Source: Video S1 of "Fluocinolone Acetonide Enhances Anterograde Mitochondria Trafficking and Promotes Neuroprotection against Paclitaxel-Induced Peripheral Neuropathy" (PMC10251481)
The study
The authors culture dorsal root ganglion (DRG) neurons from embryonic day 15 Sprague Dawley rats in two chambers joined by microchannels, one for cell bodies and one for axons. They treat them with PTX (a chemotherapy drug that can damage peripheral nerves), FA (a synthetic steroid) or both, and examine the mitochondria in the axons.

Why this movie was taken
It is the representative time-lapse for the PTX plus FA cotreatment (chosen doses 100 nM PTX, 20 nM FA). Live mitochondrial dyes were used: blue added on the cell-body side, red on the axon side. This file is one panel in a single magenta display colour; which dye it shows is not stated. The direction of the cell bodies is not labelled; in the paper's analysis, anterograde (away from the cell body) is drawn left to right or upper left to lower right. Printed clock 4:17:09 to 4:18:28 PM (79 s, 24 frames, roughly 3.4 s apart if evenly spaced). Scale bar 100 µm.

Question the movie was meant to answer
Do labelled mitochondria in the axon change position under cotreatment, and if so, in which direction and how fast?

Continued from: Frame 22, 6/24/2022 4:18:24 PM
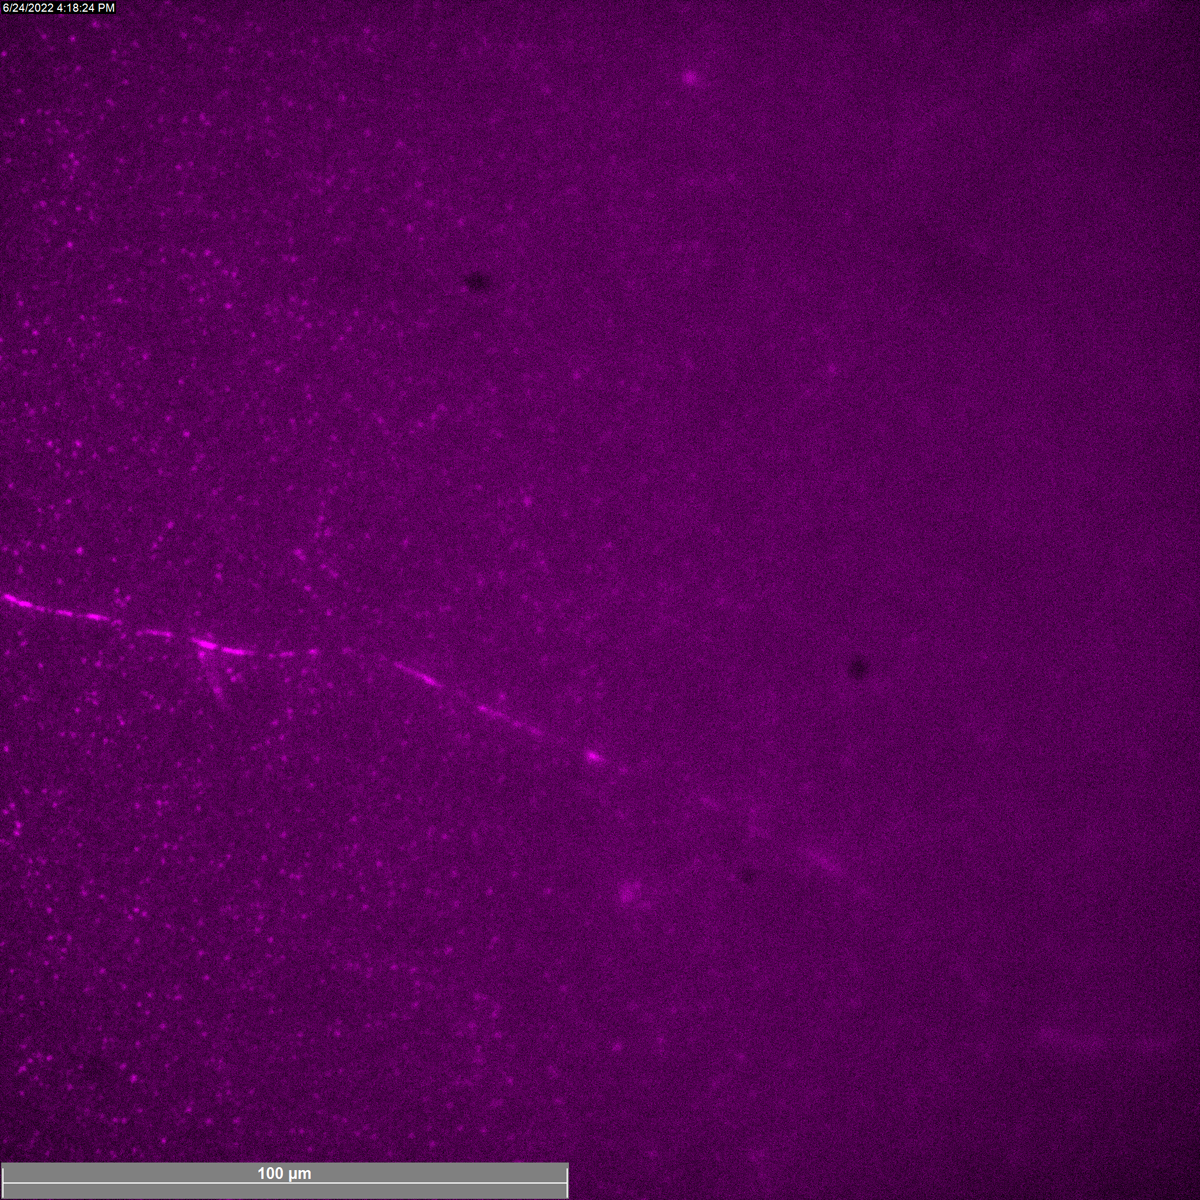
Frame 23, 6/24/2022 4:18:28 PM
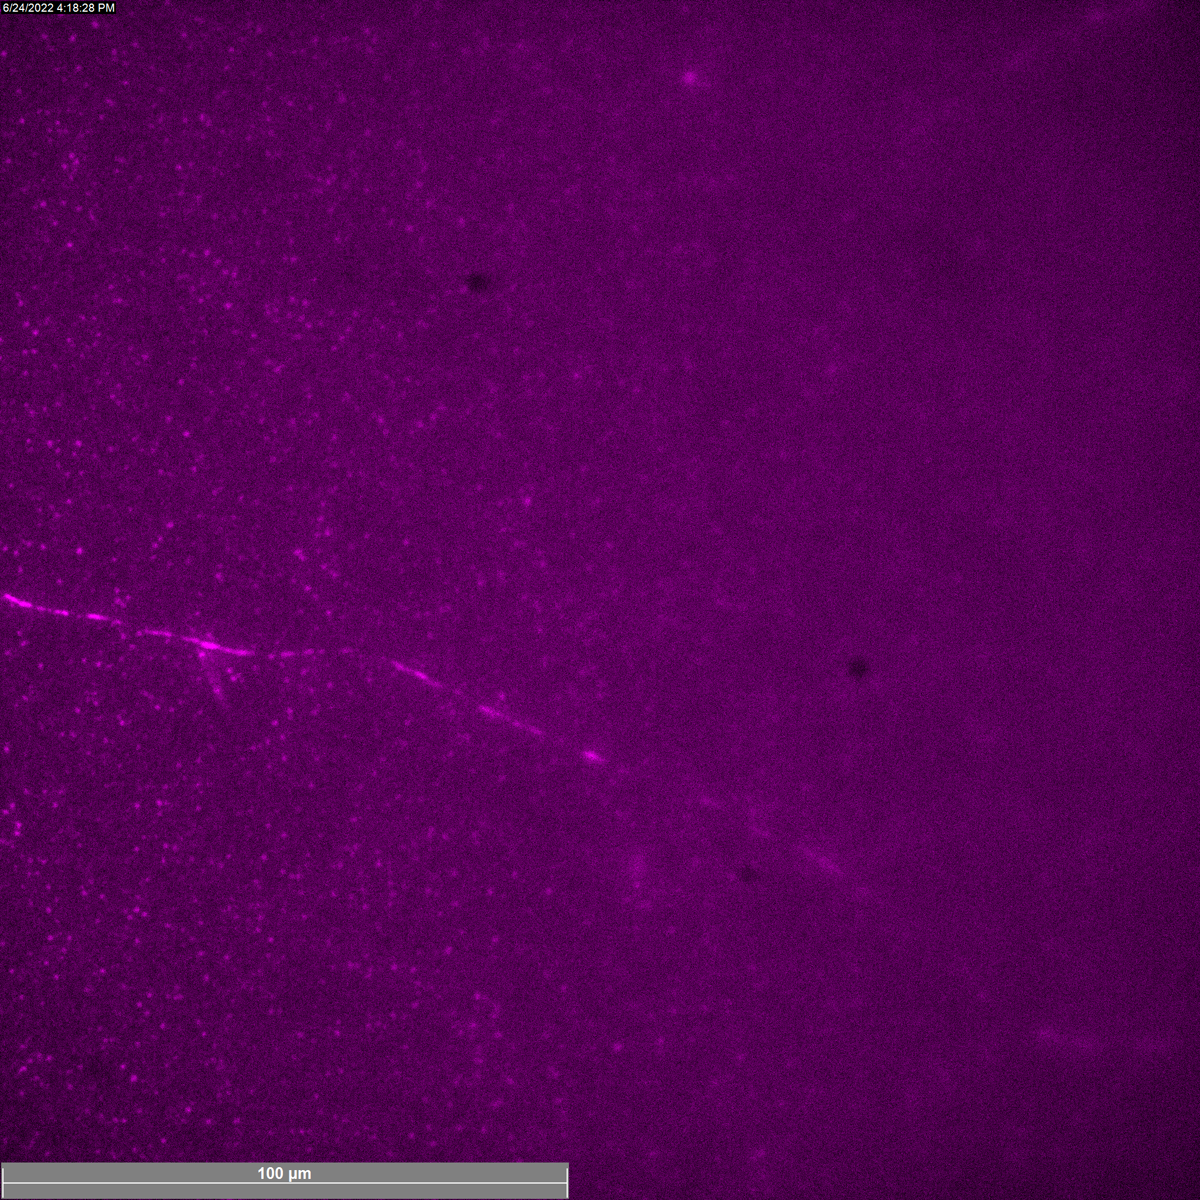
Mitochondria along this axon end the movie with another small step in the same direction, retrograde (provisionally), while many stay docked. The rod beside the side process nearly closes its gap within 4 s, regaining the two-lobed look it had at the start. The faint label already projecting from its upstream end reaches another 1–2 µm, while its far end holds, so the rod has not slid as a unit. Dynein may be stretching one of its organelles or drawing the overlapping carrier through, although dye redistribution or a slight focus change could also contribute.

Beyond the bend, the leading segment's brightest label advances about 1.5 µm toward the bend. The small piece between the bend and the rod makes just under 1 µm the same way, and farther segments stay put.

Over 79 s, travel was bidirectional. Several organelles moved retrograde, mostly at 0.2–0.5 µm/s with bursts near 1 µm/s, while at least one ran anterograde at about 1 µm/s, first into the rod and later out past the bend. Two-way transport therefore operates with both drugs present, but without a PTX-only comparison it cannot be credited to FA, and the unlabelled soma leaves its polarity unproven.

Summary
This sensory axon holds a file of mitochondria, which supply ATP and buffer calcium far from the cell body. Known from other work, kinesin and dynein move them along microtubules while anchors such as syntaphilin hold many in place. Here docked organelles, notably the bright rod beside the side process, stay put while others pass them in both directions. One carrier started near the bend and moved about 13 µm toward the rod by 4:17:34, at 0.3–0.5 µm/s and then near 1 µm/s, before stalling on a short parked piece. Meanwhile another organelle ran the opposite way. It crossed empty axon to reach the rod by 4:17:34, and label at the same pace emerged beyond the rod from 4:17:41, passed the stalled carrier and paused near the bend around 4:18:00. Between 4:18:03 and 4:18:13 an organelle left that place and ran about 13 µm farther out. Its crossing of the rod is unresolved, so these may be one mitochondrion or several. From 4:17:52 to 4:18:28 the bright label of the leading segment beyond the bend shifted about 8 µm toward the rod.

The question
Partly answered. Labelled mitochondria do change position with both drugs present, and they do so in both directions. Under the paper's convention, retrograde travel was more common, mostly 0.2–0.5 µm/s with bursts near 1 µm/s. Anterograde travel involved at least one organelle at about 1–1.2 µm/s, plus slow outward drift of a dim piece at about 0.05 µm/s. The unlabelled soma leaves the naming of directions provisional. In sensory nerves of live mice, average mitochondrial speed was about 0.3 µm/s at rest and 0.7 µm/s during fast firing (PMC3876979), so these speeds are not obviously slow. Overlap makes identities and some speeds approximate. One axon without vehicle, PTX-only or FA-only controls cannot show whether FA preserves or restores transport.

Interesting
First, oppositely moving mitochondria seem to pass one another and docked ones in the same thin process. I am confident that both directions occur, less so that one organelle made the whole anterograde journey. The process might also be two axons lying together. Photoactivating one mitochondrion, with a membrane marker to count axons, would test this.

Second, the retrograde carrier stalls beside the rod where a faint side process meets the axon. Mitochondria gather at branch points in motor neuron axons (PMC6134038). My confidence in the stall is moderate, and low that a branch causes it, since another organelle probably passed the same place. Repeated tracking and syntaphilin knockdown would help.

Third, the rod's gap is present at 4:18:03, closed at 4:18:06, open again from 4:18:13 to 4:18:24 and nearly closed at 4:18:28. Its middle was dim from the start, so two organelles end to end are likeliest; a thin neck or brief fusion remains possible. Testing whether photoactivated matrix GFP crosses the gap would decide. Single-drug controls, many axons and a known soma side are needed before any of this bears on FA.

